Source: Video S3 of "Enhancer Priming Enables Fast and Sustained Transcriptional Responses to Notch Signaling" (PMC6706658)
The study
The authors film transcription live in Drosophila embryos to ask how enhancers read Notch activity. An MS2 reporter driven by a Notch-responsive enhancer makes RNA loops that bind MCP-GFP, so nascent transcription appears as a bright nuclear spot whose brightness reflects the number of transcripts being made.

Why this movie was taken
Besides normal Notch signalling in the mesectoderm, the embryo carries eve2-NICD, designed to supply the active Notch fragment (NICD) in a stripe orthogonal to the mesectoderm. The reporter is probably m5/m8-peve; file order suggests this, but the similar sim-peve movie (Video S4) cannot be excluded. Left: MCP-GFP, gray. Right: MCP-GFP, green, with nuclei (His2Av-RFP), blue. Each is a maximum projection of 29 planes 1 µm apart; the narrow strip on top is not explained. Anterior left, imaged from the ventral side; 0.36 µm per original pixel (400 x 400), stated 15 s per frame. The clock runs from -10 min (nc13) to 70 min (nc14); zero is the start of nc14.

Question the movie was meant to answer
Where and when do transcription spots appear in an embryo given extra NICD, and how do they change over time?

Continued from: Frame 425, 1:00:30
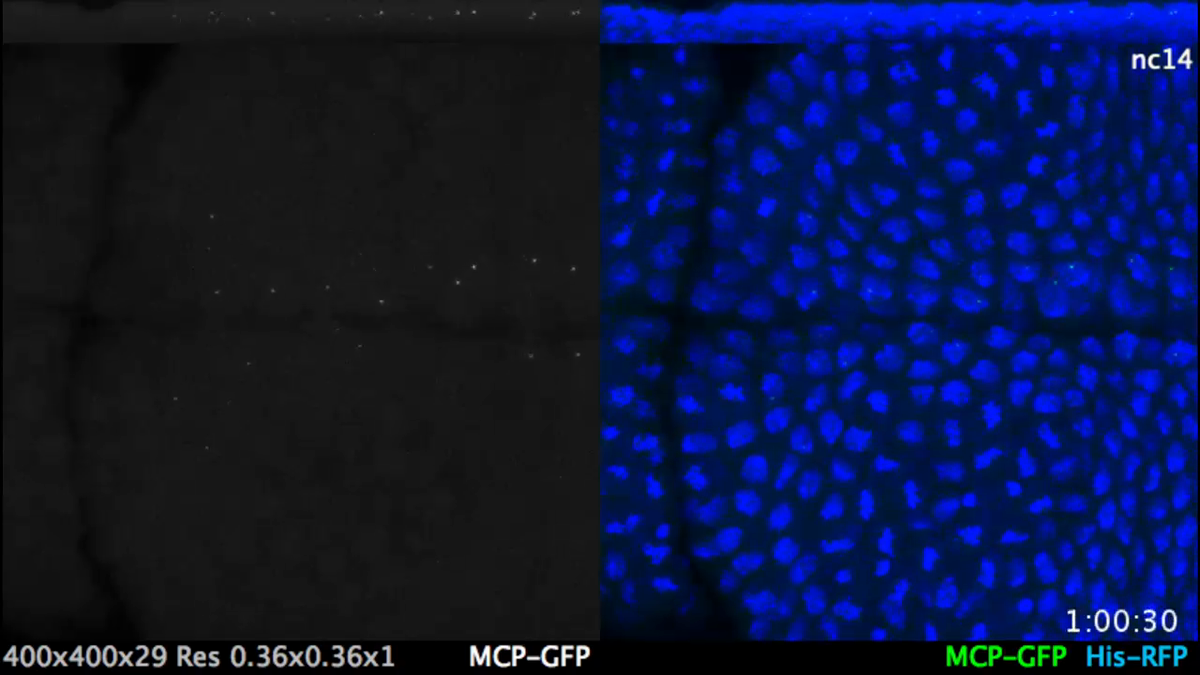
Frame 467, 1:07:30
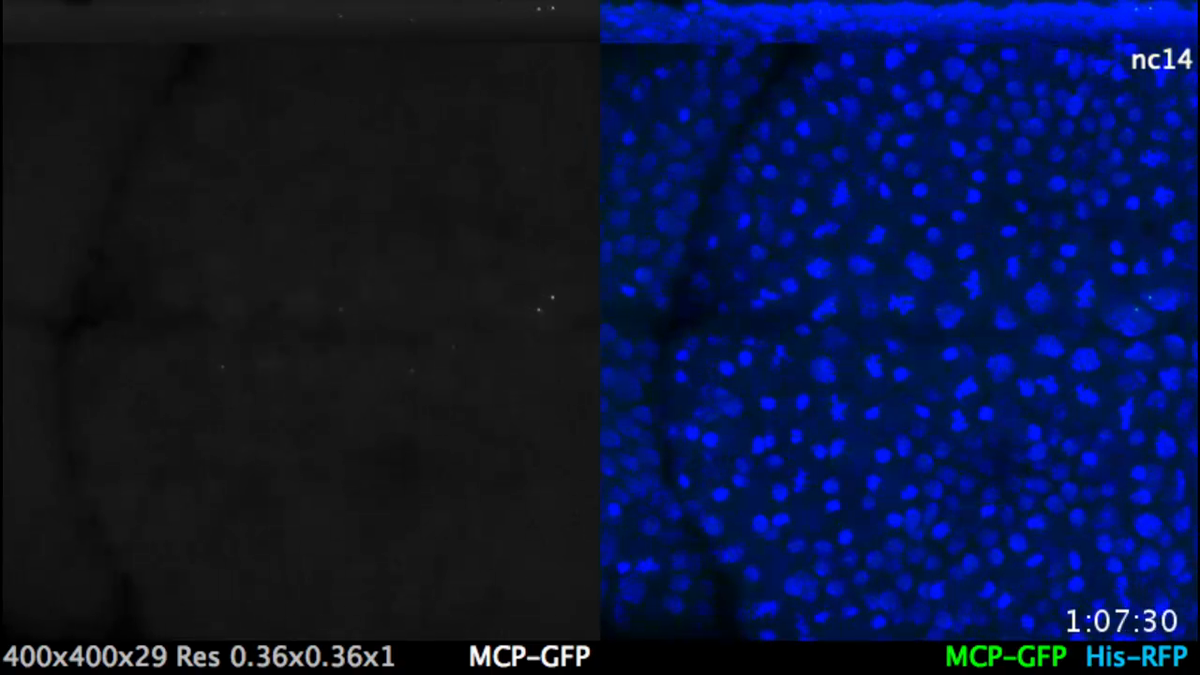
The ectoderm is carrying out mitosis 14, which starts laterally and spreads toward the midline. Condensed bars on the opposite flank began separating into paired daughters by 1:01:45, and the better-viewed flank followed around 1:04-1:05. By 1:07:30 small, rounded daughter nuclei fill both flanks, while many nuclei beside the midline are only now becoming jagged or bar-like. This confirms the earlier inference of patterned mitosis.

Reporter output has collapsed, including the last dorsal spots in the presumed NICD domain. Only two clear spots and a few faint ones remain. The clear pair lies near the midline, over large nuclei that have not visibly condensed, which fits mitotic silencing. Some spots dimmed before obvious division, so falling NICD or enhancer activity probably contributes too.

That pair kept firing while moving about 19 µm posteriorly and 7 µm ventrally, so germband extension continues through the divisions. The furrow gap has also become less distinct, consistent with final sealing.

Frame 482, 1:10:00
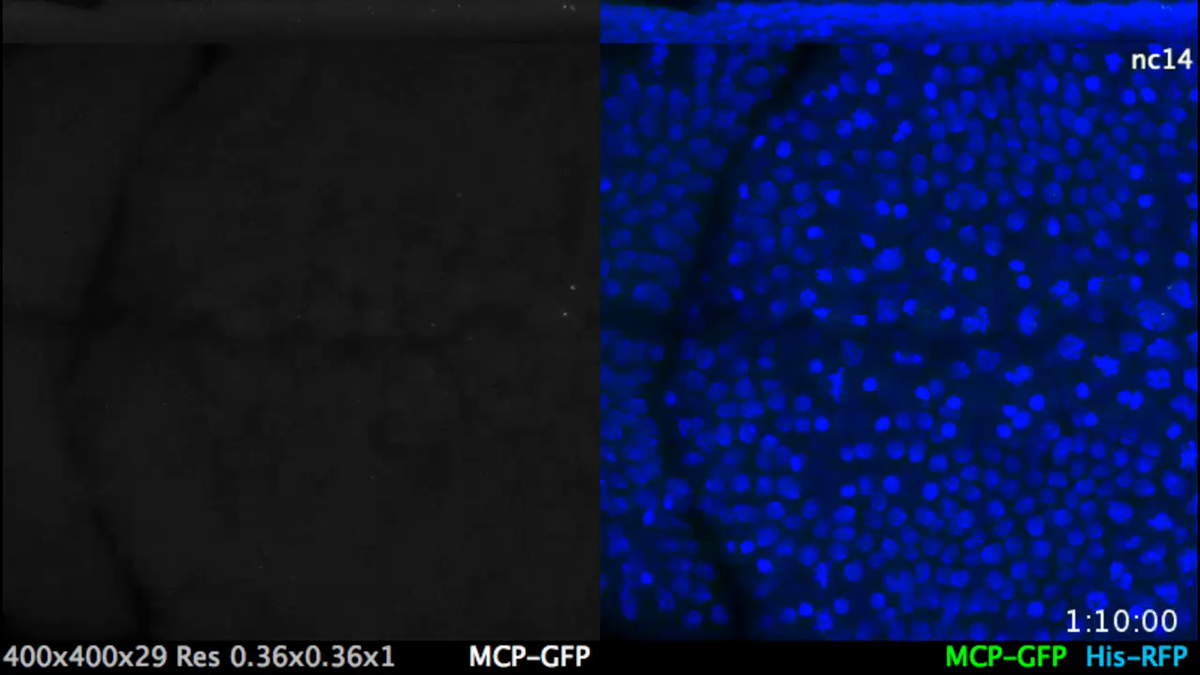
The ectoderm is finishing mitosis 14 on its flanks while the midline cells follow several minutes behind. Lateral daughter nuclei, and those anterior to the cephalic furrow, have become rounder, more evenly filled and more closely packed, as expected when chromatin decondenses after mitosis. Beside the midline, several jagged nuclei tightened into bars and some split into pairs, while others are still condensed.

A few midline nuclei showed faint, flickering spots between about 1:08 and 1:09:30, and almost all had gone by 1:10, probably because condensation silenced them. The persistent pair still fires over large posterior nuclei, now mottled and perhaps starting to condense. The re-formed lateral daughters show no clear spots, even in the presumed NICD domain. Mitosis alone therefore may not explain the loss there; NICD or enhancer cofactors have probably declined, though restart may simply need longer.

The pair moved another 5-6 µm posteriorly, but the cephalic furrow also shifted posteriorly by a few micrometres, so part of this is bulk movement and only the rest could be germband extension.

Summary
Notch activity is read by nuclei that also carry positional information. Cleaved NICD acts with Su(H) on the enhancer, Dorsal and Twist are known to assist, and Snail probably blocks the response in mesoderm. In nc13 about a fifth of nuclei fired the reporter without a Notch pattern, and mitosis silenced them (about -6 to -1 min). A weak bout followed at about 2-10 min of nc14, at first field-wide, then only on the flanks. A patterned response began at 15:45-20:45 and peaked at about 24-30 min, forming a cluster about 45 µm wide on each flank in the presumed eve2-NICD domain, with silent ventral nuclei between. Mesectodermal rows outside this domain became clear only from 33-41 min, as the cluster lost about two thirds of its output. The ventral furrow formed from about 42 min and internalised the silent cells. Total reporter output then doubled by 48-51 min, while the rows, about 85 µm apart, came within 11-45 µm of each other by 52:30. The cephalic furrow and early germband extension followed. Output fell from about 52 min. From 59 min, patterned mitosis 14 swept from the flanks toward the midline, and output had nearly ended by 1:10:00.

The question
Largely answered for where and when. Extra NICD is associated with early, dorsally extended transcription in a limited axial domain (20:45, 31:00), but not with a complete transverse stripe, because ventral nuclei stay silent. The mesectodermal rows fire along more of the axis later (41:15, 44:30). Both responses persist through furrowing (52:30), become intermittent and sparse after about 57 min, and are nearly gone by 1:10:00. A companion m5/m8-peve embryo without eve2-NICD makes only the late mesectodermal rows, so the cluster is probably due to the extra NICD. NICD seems insufficient for this enhancer in mesoderm, consistent with Snail repression; in a companion embryo, probably sim-peve with eve2-NICD, spots do extend into the mesoderm, so the block probably depends on the enhancer. The nc13 firing, shared with m5/m8-peve, makes m5/m8 the likely reporter here. NICD, Snail and eve2 are not visible and one embryo per condition was compared, so cause is inferred.

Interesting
1. The presumed NICD domain fires roughly 15 min before the rows outside it, then fades while anterior spots stay bright. NICD supply may limit onset, and its later decline may limit output. I am fairly confident of the timing, less of the cause. Tagged NICD at different doses would test it.

2. Spots in the same mesectoderm nuclei brighten as the mesoderm invaginates, and total output doubles from 41 to 49 min. Other work found such a rise at the start of invagination, also with supplied NICD (PMC9183233). Confidence in the rise is high; that tissue movement causes it here is inferred, and a changing view may add. Blocking furrow formation in eve2-NICD embryos would test it.

3. One spot per active nucleus in nc13 and early nc14 argues for Notch-independent transcription, also present without eve2-NICD. From about 5 min the ventral nuclei fall silent before the flanks, perhaps early Snail repression; confidence in that cause is low. Mutating Su(H), Dorsal/Twist or Snail sites would identify the inputs.

4. Lateral daughter nuclei show no clear restart after mitosis 14, yet a midline pair still fires at 1:10:00. Output was already falling from about 52 min, and the embryo without eve2-NICD also declines before most midline nuclei divide, so mitosis probably ends a response already fading. Confidence is moderate. Blocking mitosis 14 in *string* mutants, and filming longer, would test it.

